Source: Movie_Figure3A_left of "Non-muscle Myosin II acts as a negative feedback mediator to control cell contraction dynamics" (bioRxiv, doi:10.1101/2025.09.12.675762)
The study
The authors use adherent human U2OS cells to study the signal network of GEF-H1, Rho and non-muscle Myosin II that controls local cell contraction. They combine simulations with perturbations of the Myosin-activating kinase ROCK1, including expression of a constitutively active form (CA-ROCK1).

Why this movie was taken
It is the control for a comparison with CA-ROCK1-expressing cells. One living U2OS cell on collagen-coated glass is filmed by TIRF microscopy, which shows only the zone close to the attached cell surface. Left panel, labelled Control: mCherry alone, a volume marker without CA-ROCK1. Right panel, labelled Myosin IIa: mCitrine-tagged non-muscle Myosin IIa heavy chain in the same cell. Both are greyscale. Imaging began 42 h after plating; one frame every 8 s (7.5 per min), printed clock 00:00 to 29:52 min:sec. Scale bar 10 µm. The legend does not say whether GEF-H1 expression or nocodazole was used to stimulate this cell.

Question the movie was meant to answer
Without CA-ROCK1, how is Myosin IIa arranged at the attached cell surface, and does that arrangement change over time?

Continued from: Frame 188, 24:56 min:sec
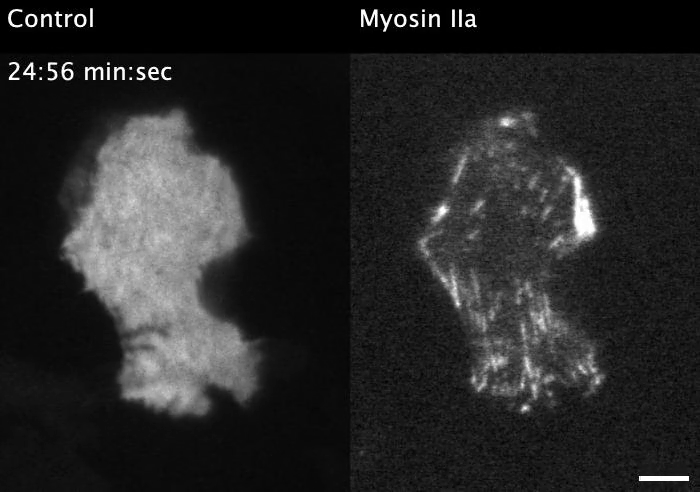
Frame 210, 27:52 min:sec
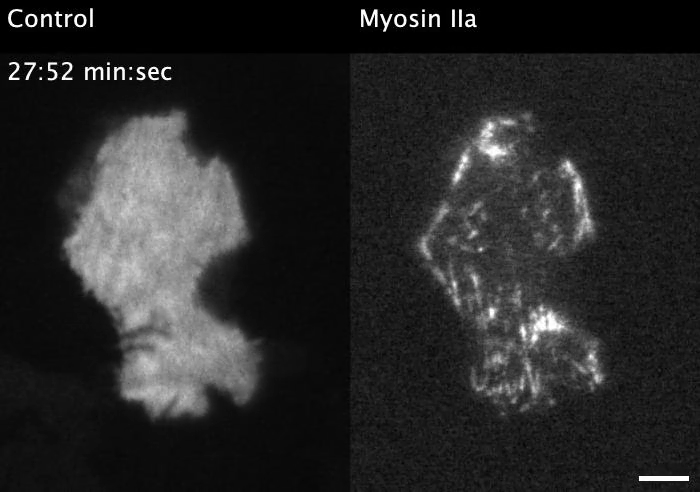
The cell unloads its flank cable while rebuilding clusters at the waist and far tip, so the cable's lasting position again hides large changes in its myosin content. Its dense block holds until about 26:24, then hollows into thin strands and leaves a dimmer arc. Yet the mCherry notch toward the tip deepens, so myosin amount in the cable alone does not set how far this edge is drawn in; remaining tension or pull from the tip may contribute.

On the cable side of the waist, loose strands fade at their upper ends, then myosin condenses lower down into a compact block after about 26:24. Local contraction plus new assembly fits this, without a matching mCherry rise. At the tip, the earlier focus fades before a new cluster forms farther inward and opens into a partial ring, so this is a fresh episode.

The tip-facing margin near the protruding corner gains a block, brightest around 26:56, that thins into a continuous edge strand while the apex hardly moves.

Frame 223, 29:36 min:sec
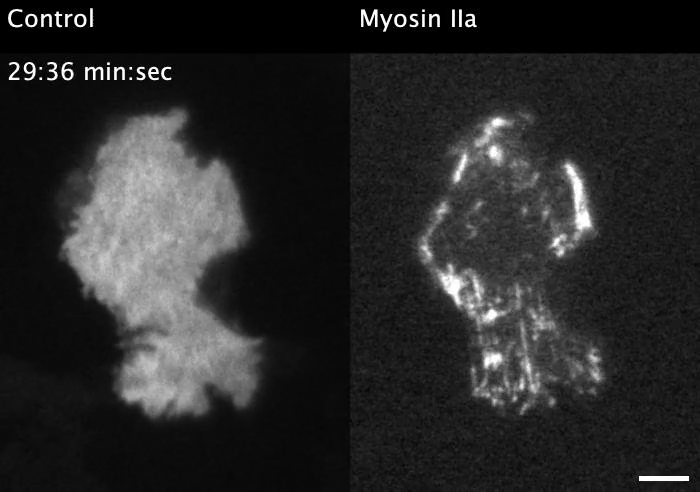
The cell now switches its strongest waist assembly to the edge opposite the flank cable and reloads the cable itself. The cable-side block begins to break up after about 28:24 and is mostly gone by 29:20. Meanwhile, strands along the opposite edge thicken from about 28:48 and merge into a dense cluster. No stream crosses between them, and mCherry shows no matching rise at the new cluster, so separate turnover plus local contraction fits best.

The flank cable thickens into a bright, continuous bar and gains a hooked cluster at its waist end. Its outer edge barely moves, but the mCherry notch toward the far tip deepens by a further 0.7 µm or so, perhaps drawn in by cable or tip tension. Interior spots beside the cable fade, though a few could have been swept in. At the far tip, the partial ring breaks into a rim and a focus.

A patch also brightens in the smaller lobe, again with no change in mCherry there, so it too points to local filament gain.

Without CA-ROCK1, this cell thus keeps redistributing Myosin IIa to the end, reusing preferred sites irregularly, consistent with Rho activation and delayed inhibition.

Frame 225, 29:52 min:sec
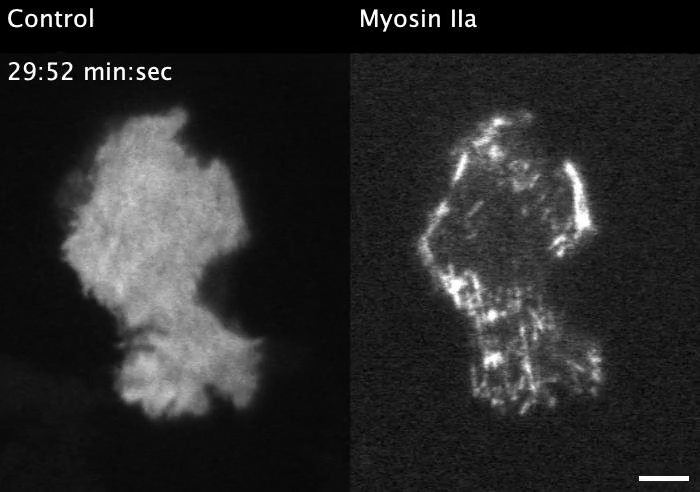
The cell changes little in these last 16 seconds, which sets a lower time limit: its Myosin IIa clusters mostly keep their places over seconds and rearrange over tens of seconds to minutes. The flank cable stays bright and continuous, while its hooked waist end resolves into short strands. The focus near the far tip dims as a small new ring of myosin brightens between it and the cable, where only a faint haze lay before, so a fresh cluster is probably starting to assemble there. The dense cluster on the waist edge opposite the cable loosens slightly into strands. This may be the start of dispersal, but the movie ends too soon to tell.

Along the corner's tip-facing margin, the edge strand and the short bundle draw into a nearly continuous line. Filaments probably align or assemble along a shared actin cable there. The mCherry outline barely moves.

So, without CA-ROCK1, myosin in this cell combines edge cables that last but remodel with clusters that come and go at recurring sites. That fits Rho activation with delayed inhibition, though one cell without a Rho signal cannot prove it.

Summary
Myosin IIa filaments pull on actin in this U2OS cell. In general, Rho promotes their assembly through ROCK, and delayed inhibition of the Rho activator GEF-H1 by myosin can turn contraction into local pulses (PMC7710677). At 00:00 the cell has myosin in edge cables, interior stripes and patches, with little in the broad lobe's centre. Clusters then assemble and disperse at the corner, far tip and waist, usually within one to a few minutes. The corner loses much of its myosin by 01:52, reloads by 02:56 and loses much again by 05:36; corner and tip are both loaded at 13:52. The corner's edge tends to draw in while its myosin builds and to pause or advance after it falls, and has receded about 2 µm by 21:20. The cable-side waist builds a dense block by 19:28, which later disperses. The flank cable outlasts these clusters but gaps, splays, dims and refills; it is bright again at 29:52, although its early link to the waist is gone. At most sites myosin changes greatly without matching mCherry changes, which points mainly to filament turnover and local contraction; the edge between flank and waist is the exception, where mCherry falls too. The cell keeps its two-lobed form, while that edge becomes deeply indented.

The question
The movie answers the descriptive question clearly for this cell. Without CA-ROCK1, Myosin IIa forms edge cables, aligned stripes or strands, and compact clusters, and this arrangement changes throughout. Clusters mostly hold their places over seconds but rearrange over tens of seconds to minutes, reusing sites irregularly. The corner at 00:00, 05:36, 13:52 and 19:28, and the waist block at 19:28 but not 29:52, show this; the flank cable shows persistence with remodelling. The mechanism is answered only partly: pulsed Rho activity fits, but Rho, GEF-H1 and ROCK activity are not visible. One cell, with its stimulation unstated, cannot show how typical this is or what CA-ROCK1 changes.

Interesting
1. The flank cable's waist segment loses myosin between 05:36 and 13:52. The edge there withdraws from about 09:50, by roughly 4 µm at its deepest by 19:28, leaving a faint mCherry haze. Lost adhesion may let tension along the remaining actin draw the edge inward. Myosin starts to fall before the sustained withdrawal, but the two then overlap, so the cause is uncertain, and partial lifting is likely to contribute. Imaging paxillin and actin, with laser cutting of the cable, would test this.

2. The broad lobe's centre stays myosin-poor although mCherry shows membrane near the glass; only sparse spots near 13:52 and a row of spots near 18:30 cross its base. Rho activation may be confined to the margins, or the centre may lack suitable actin. The pattern is clear, its cause a guess. A Rho sensor with an actin marker, plus optogenetic Rho activation at the centre, would separate these.

3. The short bundle opposite the flank cable keeps its place while its myosin content about doubles and falls again, strongest near 12:16, and by 29:52 it nearly joins the corner's edge strand. Stable actin anchored at adhesions may retain myosin while filaments exchange. Persistence is clear, exchange unproven. Photobleaching bundle and clusters, with adhesions labelled, would compare turnover.

